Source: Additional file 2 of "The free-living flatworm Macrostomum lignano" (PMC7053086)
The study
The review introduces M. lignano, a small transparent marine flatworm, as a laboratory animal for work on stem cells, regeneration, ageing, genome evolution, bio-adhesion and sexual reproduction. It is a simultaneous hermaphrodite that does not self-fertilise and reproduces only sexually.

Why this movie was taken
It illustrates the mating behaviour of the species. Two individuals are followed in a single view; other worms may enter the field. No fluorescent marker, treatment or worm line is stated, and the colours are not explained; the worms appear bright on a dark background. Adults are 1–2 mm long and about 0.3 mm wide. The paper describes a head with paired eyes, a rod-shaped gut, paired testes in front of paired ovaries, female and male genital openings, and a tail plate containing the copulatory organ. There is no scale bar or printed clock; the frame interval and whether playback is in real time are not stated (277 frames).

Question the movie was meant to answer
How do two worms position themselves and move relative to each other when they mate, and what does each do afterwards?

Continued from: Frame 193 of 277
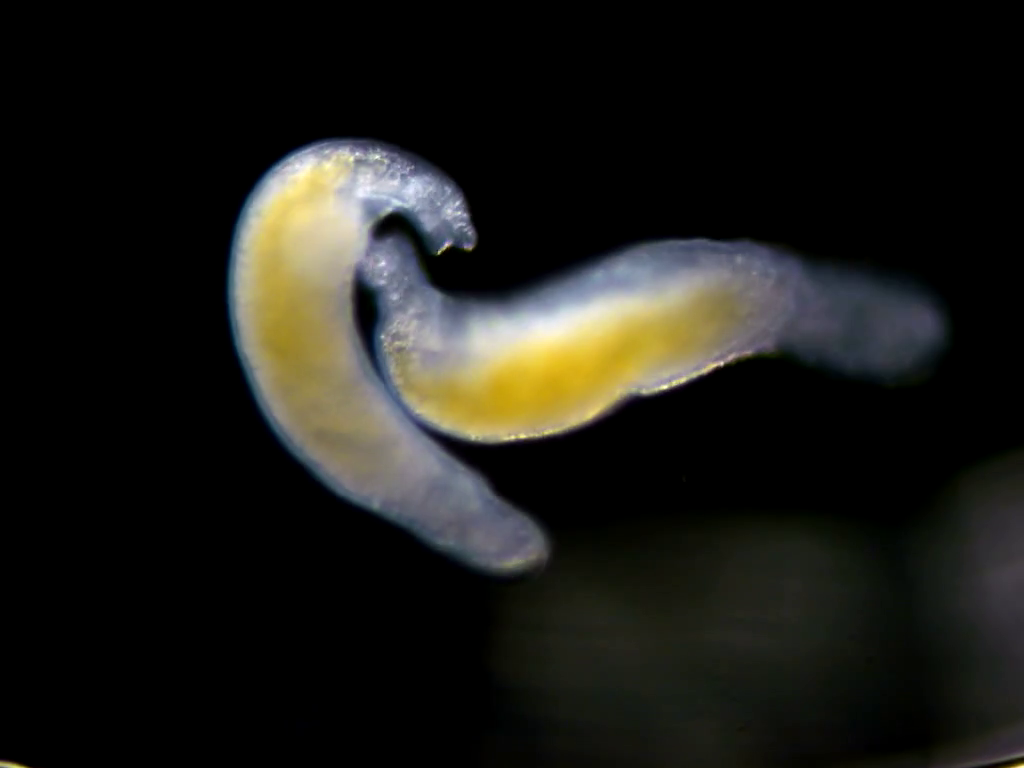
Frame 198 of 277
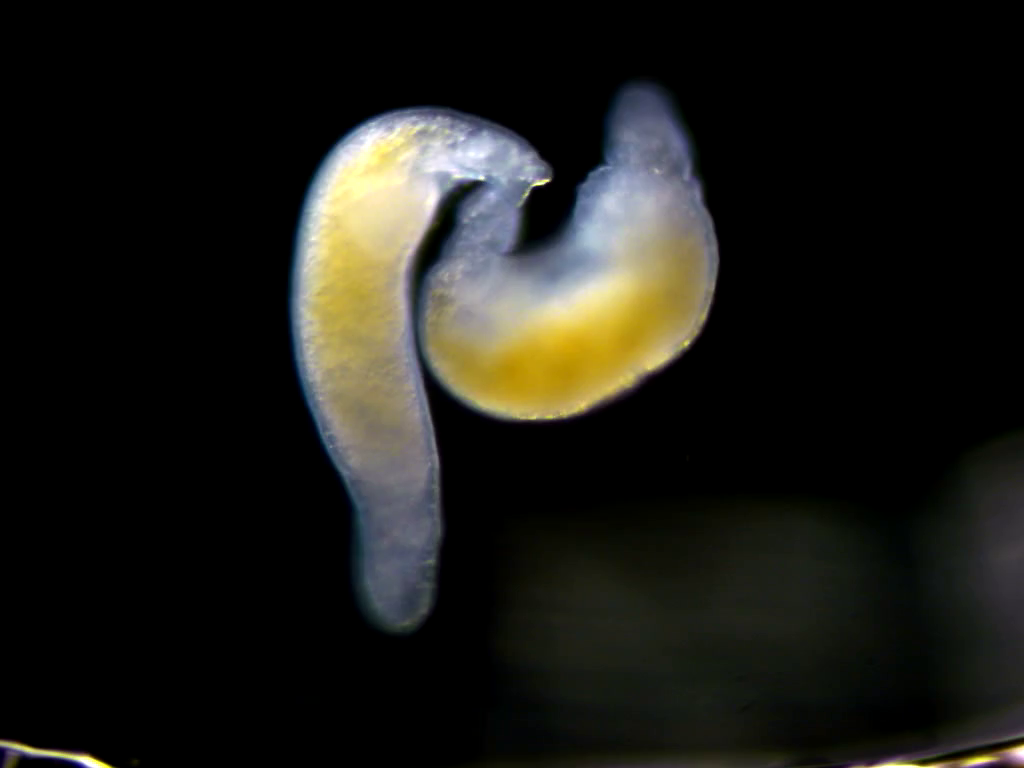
The second genital contact now seems to be ending, as the lower worm's tail tip leaves its place beside the upper worm's pale, probably egg-containing region. At first both tails barely move while the upper worm straightens its front trunk away from its partner and the lower worm raises its head. Then, within one frame step, the lower worm bends its front trunk into a deep U and its tail tip shifts backward along the upper worm, opening a gap at the old contact site. It now lies against or beneath the upper worm's tail plate.

Strong ventral longitudinal contraction probably drives the U, and its pull may help dislodge the tail. If the stylet was inserted at the earlier site, it has probably been withdrawn, but overlap of the tails hides whether any attachment remains. The lower worm's inward curl could be the first stage of doubling over to suck, or another attempt to clasp; its mouth has not reached its own belly.

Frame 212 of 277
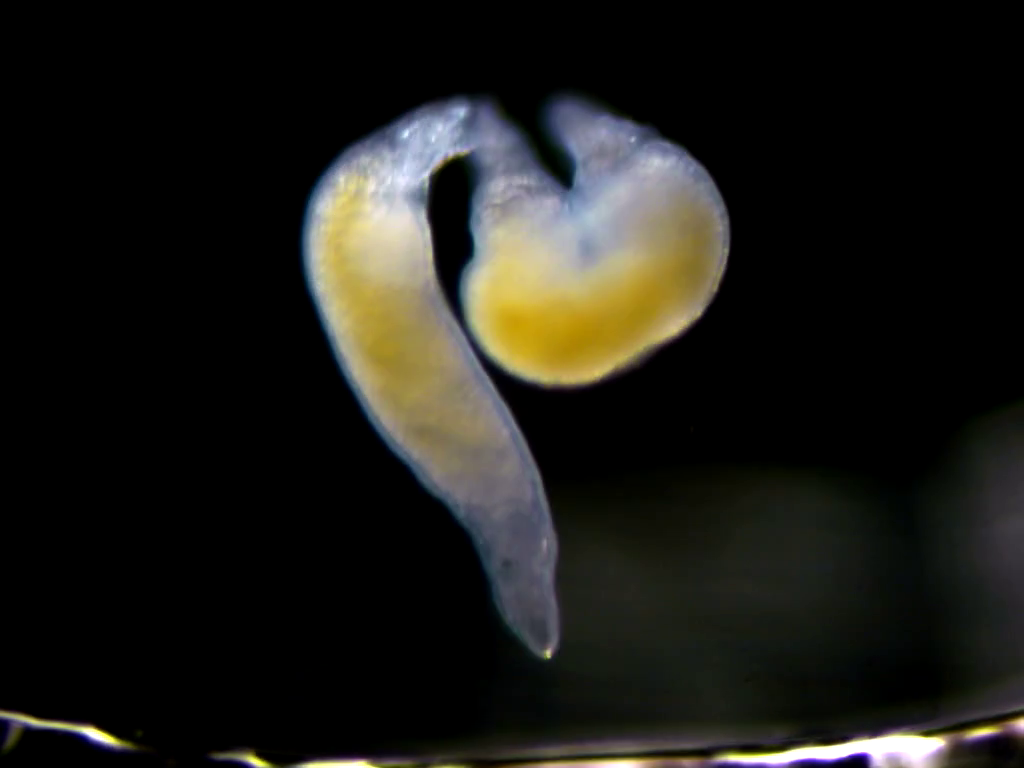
The lower worm is folding further onto its own ventral side, which strengthens the case for the first stage of sucking, while the tails still meet near their tips. It first stretches its head and draws it back, and its U then closes gradually into a sharp V. Within the last frame step, its head tips inward toward its own tail. Probably sustained ventral longitudinal contraction bends the trunk. The mouth lies just behind the eyes, so this fold carries it toward the female opening, but a gap remains and no mouth contact can be seen.

The upper worm does not double over. It straightens its rear trunk, so its tail plate swings from lying across its partner's to pointing outward. Its front shortens briefly midway, then stretches long and narrow, with an eye spot now visible. The lower worm's tail, less covered, reaches up to it as a tapering strand. Residual tail-plate adhesion could explain this last link, although simple overlap remains possible. The old contact beside the pale region stays open, supporting an end to mating there.

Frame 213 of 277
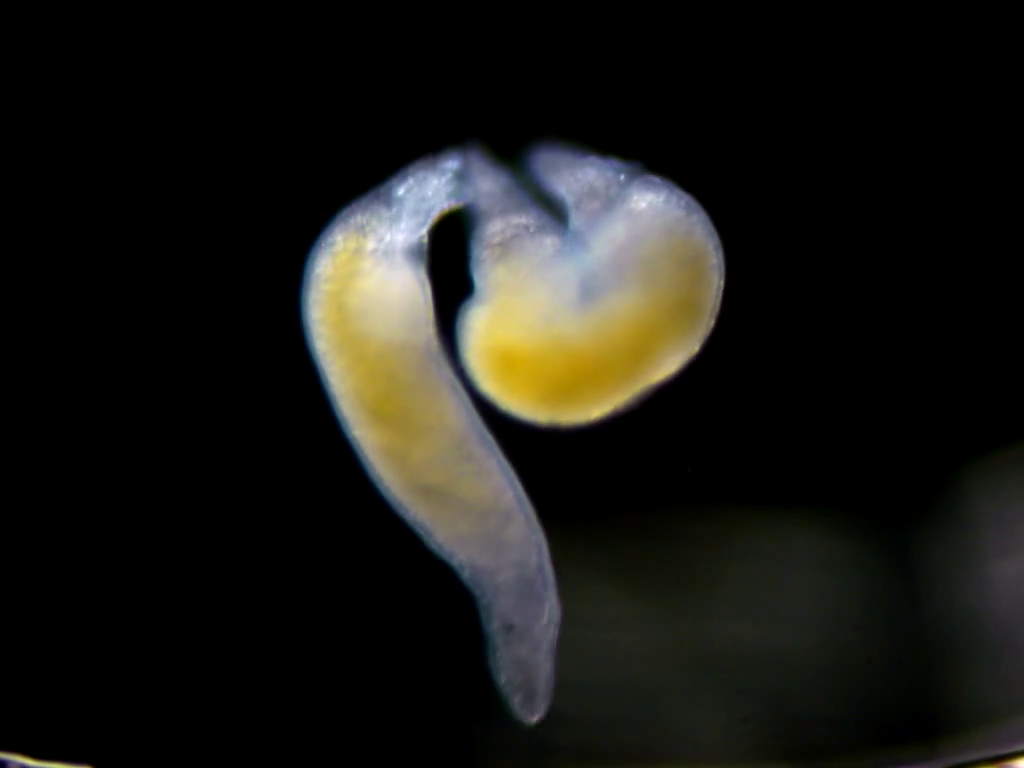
The lower worm tightens the fold a little more, continuing toward its own tail rather than reopening, which modestly strengthens the reading of an early suck posture. Within this one frame step its head tips farther inward and the slit between head and tail narrows, while the rest of its folded trunk hardly changes. Ventral longitudinal muscle at the neck is therefore probably doing most of the work now, with the trunk muscles simply holding the bend. The mouth has still not visibly reached the female opening, so sucking itself is not shown.

The upper worm stretches its head slightly longer and swings it a little outward, probably by circular muscle contraction, and shows no sign of doubling over. The two tails still meet near their tips, and the gap at the old genital contact stays open. Residual adhesion or mere overlap remain equally possible. The pair's shared displacement is mostly movement of the view.

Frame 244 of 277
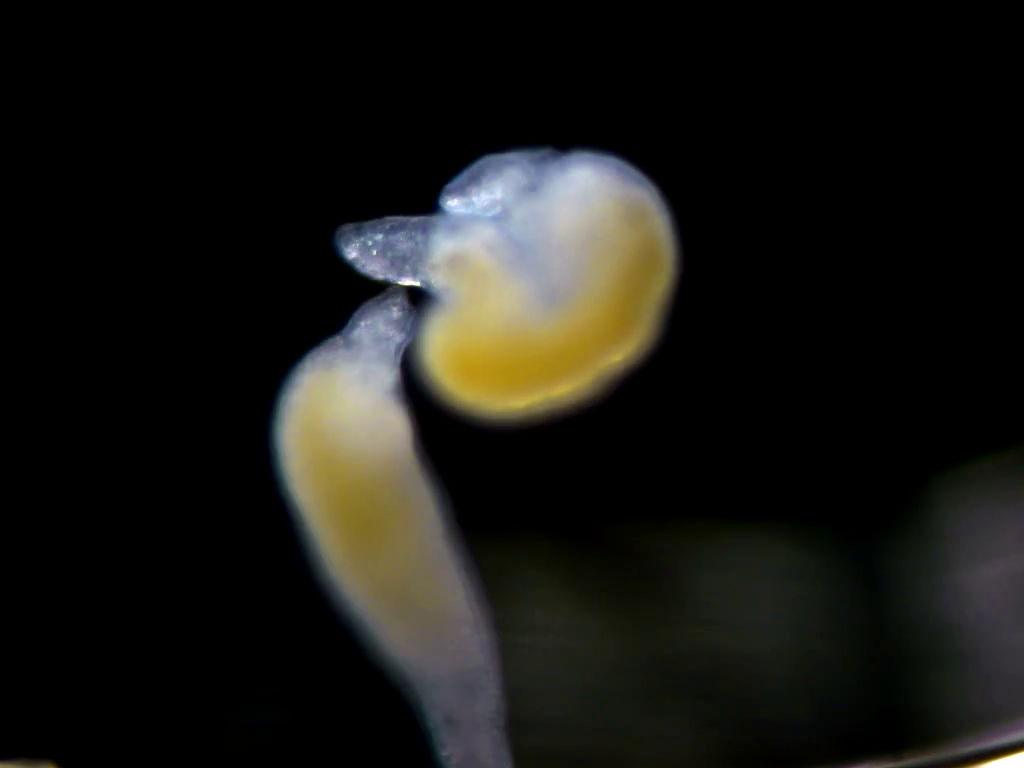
The lower worm has completed its fold, now most probably in the suck posture, with its head laid across its own belly just in front of the tail plate, where the female opening is expected. The slit between head and belly closes early in the interval, and the worm then holds this near-closed ring. Sustained ventral longitudinal contraction probably keeps it shut. In other studies the pharynx works on the female opening at this stage, possibly removing ejaculate components [PMC11948766], but the mouth, pumping and any sperm are not visible.

The last link between the tails breaks as the ring closes, because the upper worm moves forward. It stretches its head out of view and then shortens, and its trunk shifts headward past its partner. This draws its tail plate off the lower worm's, which is left projecting freely past its owner's head. The clasp is over, although the upper worm's tail tip lingers at the base of its partner's tail plate. The upper worm does not double over: it briefly bends its head aside, then straightens and stretches away again, so the post-mating response here is one-sided so far.

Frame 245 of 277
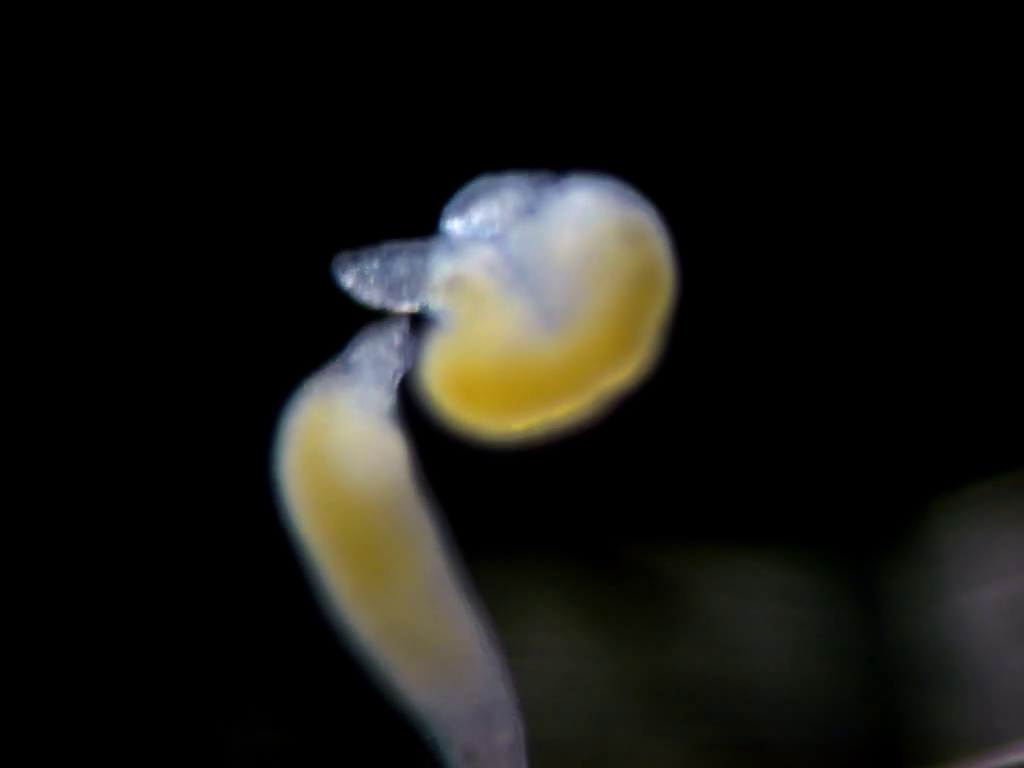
The lower worm holds its fold, so the probable suck posture is being maintained rather than merely passed through. Its head stays pressed across its belly just in front of the free tail plate, and the bent trunk keeps the same curve. The head looks slightly rounder, and the tail plate tilts a little away from it. Both could reflect small adjustments of neck and tail muscle against the belly, but they are too slight to count as pumping by the pharynx. The mouth and female opening remain hidden, so sucking itself is still inferred from posture.

The upper worm leaves its tail tip beside its partner's tail plate, with no sign of renewed clasping. Its visible front trunk angles slightly farther to the side, probably through mild one-sided longitudinal contraction, but its head lies outside the view, so what the head is doing cannot be judged. Most of the pair's common displacement is movement of the view.

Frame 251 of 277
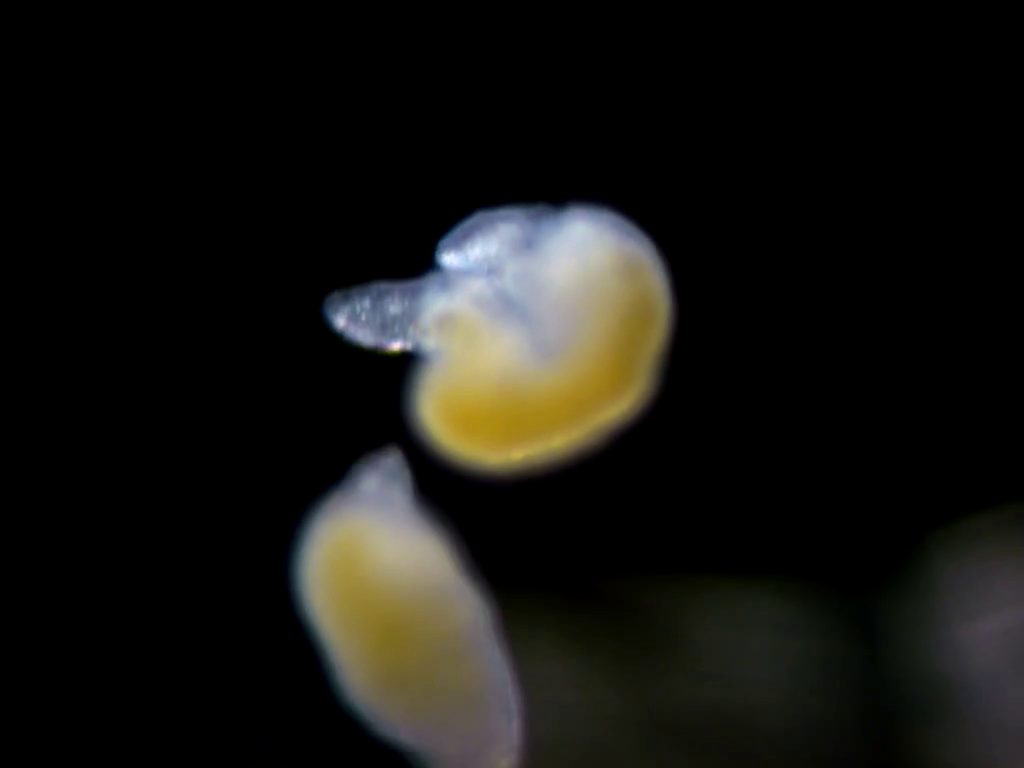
The upper worm now leaves its partner, so the two animals separate fully while the lower worm stays folded in its probable suck posture. The upper worm's tail tip withdraws abruptly from beside its partner's tail plate early on, lingers near the outside of the folded trunk, and then pulls away with a steadily widening gap.

The leaving worm's visible trunk becomes shorter and broader, and its gut is compressed lengthwise. Its longitudinal muscles have therefore probably contracted and drawn the tail toward the front end, which had stretched away earlier. Its tail plate comes away narrow and pointed, with no strand to the partner, so any adhesive hold has probably ended. Whether its hidden head grips the surface or cilia help it move cannot be judged.

The lower worm barely reacts to losing contact, which suggests it holds the fold with its own ventral muscle rather than by bracing against its partner. Its head becomes slightly more pointed, but pharyngeal pumping is not visible. The visible part of the upper worm still shows no doubling over.

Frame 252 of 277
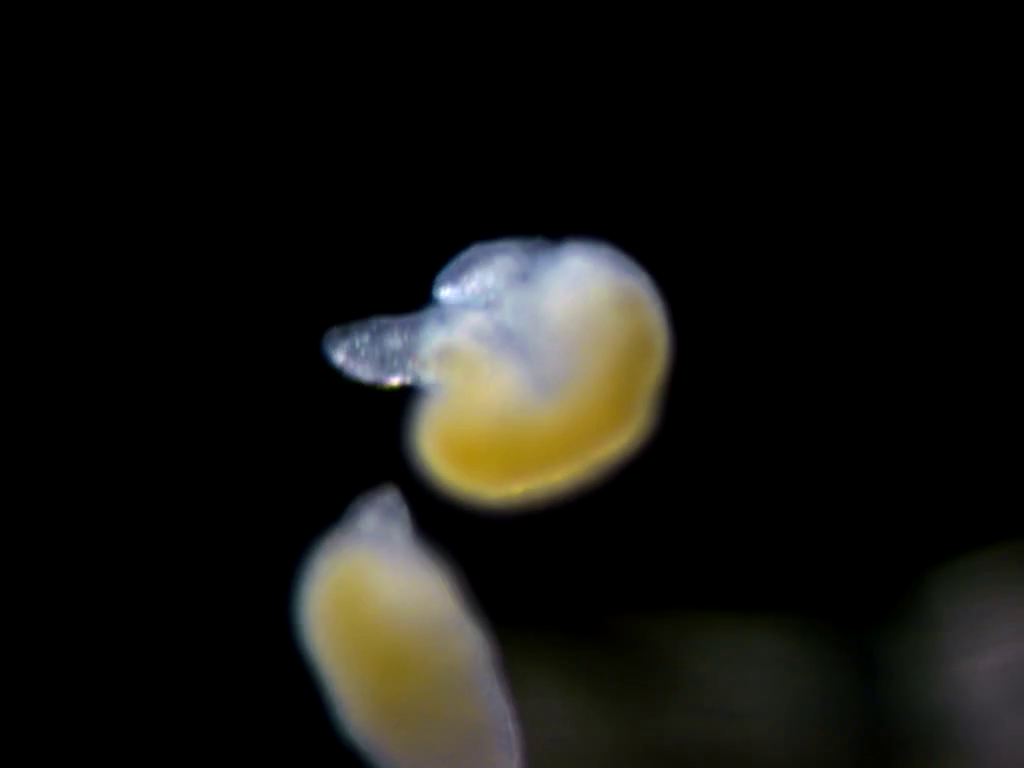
The folded worm (the former lower worm) holds its probable suck posture unchanged. Its head stays pressed across its belly in front of the free tail plate, and the trunk keeps the same bend, so the ventral longitudinal muscle is probably in steady contraction. No pulsing at the head-belly contact suggests pharyngeal pumping, though a single frame step could easily miss it and the mouth remains hidden.

Its former partner draws its tail tip only very slightly farther away, continuing the separation with no renewed contact. Its visible trunk stays short and broad, so longitudinal contraction is probably being held rather than increased. Nearly all the displacement is movement of the view, shared by both worms and the background, so it does not show either animal gliding. With its head out of view, the leaving worm still shows no sign of doubling over, and the visible post-mating response remains one-sided.

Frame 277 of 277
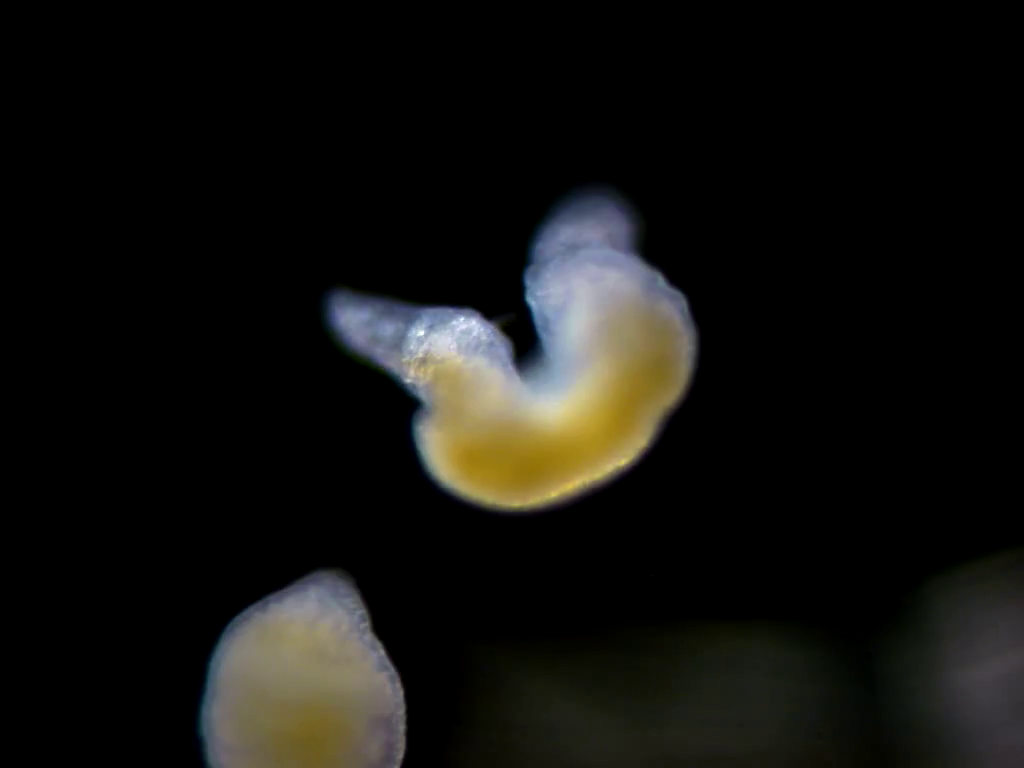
The folded worm ends its probable suck posture and reopens, so the fold was a bout with a definite end rather than a resting shape. It stays closed at first. Its head then stretches forward over the base of the tail plate, lifts off the belly and swings steadily away, turning the ring into a wide U. Ventral longitudinal muscle has probably relaxed while dorsal muscle pulls the front trunk back.

As the cleft opens, a fine, faint strand spans it. It runs from the belly in front of the tail plate, near where the female opening is expected, to the facing underside behind the head, where the mouth should lie. It draws out as the gap widens and comes free on the head side in the last step, leaving its loose end projecting from the belly. A link between these two places strengthens the case that the mouth had been at the female opening. In other studies, sperm often stick out of this opening after a suck [PMC7393371], so the strand may be received sperm, but mucus or debris is possible. If sperm, it would support earlier insemination of this worm.

The other worm does not leave directly. Its tail comes back until it touches, or at least overlaps, the outside of the folded trunk shortly before the folded head lifts. That touch might have prompted the reopening, though coincidence is as likely. It then stays short, flicks its tail aside and moves clearly away. A blurred pale part briefly appears beside its trunk, possibly its head bending back, but no sucking is shown.

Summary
Two hermaphroditic *Macrostomum lignano* mate, separate and respond differently. Through frames 1–182 they hold a reciprocal clasp, each trunk hooked around the other's tail and the tails joined at the centre. Body-wall muscles probably act regionally: rear trunks stay bent while heads stretch and swing. The front of the coil loosens and tightens repeatedly (frames 54–132). Even when the upper worm pulls away (frames 167–182), the tails hold, probably by adhesive organs, inserted stylets or muscular gripping.

Release comes in steps. The upper worm's tail plate lifts free about frame 189, the lower worm's tail leaves its genital contact at frame 197, and the last tail overlap ends about frame 222 as the upper worm moves forward. The lower worm meanwhile folds its head onto its own belly, most probably to suck, keeps the fold nearly closed from about frame 225 to 265 and reopens by frame 277. Its partner withdraws from frame 247, but its tail returns to touch or overlap the folded trunk at frames 262–263 before it moves off. Stylets, sperm transfer and pharyngeal pumping were never resolved. Without a known frame interval, real durations cannot be given.

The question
The movie answers the question partly. It shows the mating position clearly: the worms interlock head to tail, their tail regions held together on the ventral side while the heads move freely (frames 1, 97 and 167). It also shows that either worm can loosen its front without ending the mating (frames 54 and 132), and that the tails release one after the other (frames 189–222). Afterwards the lower worm doubles over in a probable suck and reopens (frames 213–277), while the upper worm withdraws, with one brief return. A suck almost directly after mating is usual in this species [PMC7393371]. Courtship is missing because the pair is already coupled. Sperm transfer is inferred, and the departing worm's head is mostly out of view, so its later behaviour is uncertain.

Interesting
1. Only one worm visibly doubles over (frames 212–277). Partners may differ in what they received or how they treat it; in other work the tendency to suck depends on the partner's mating status and genotype [PMC11948766]. I am confident of the fold, but not that the partner never sucked. Wide-field filming of many pairs, with labelled sperm from one partner, would test whether sucking follows receipt.

2. A fine strand spans the opening cleft between the folded worm's belly, near the expected female opening, and its mouth region (frames 274–276), then hangs free from the belly (frame 277). It could be received sperm drawn out by the suck, though mucus or debris is possible; confidence is moderate that it links the two sites and low that it is sperm. High-magnification imaging after matings with fluorescent-sperm donors would identify it.

3. The tails hold under strain (frames 167–182), yet release separately while the worms curl, straighten and rearrange (frames 189–198). Each worm may control its own attachment, perhaps ending donation independently. Separate release is fairly certain, its mechanism is not. Comparing normal worms with adhesion-deficient or stylet-defective worms, while imaging the stylets in pairs confined under a coverslip, would separate gripping, adhesion and insertion.

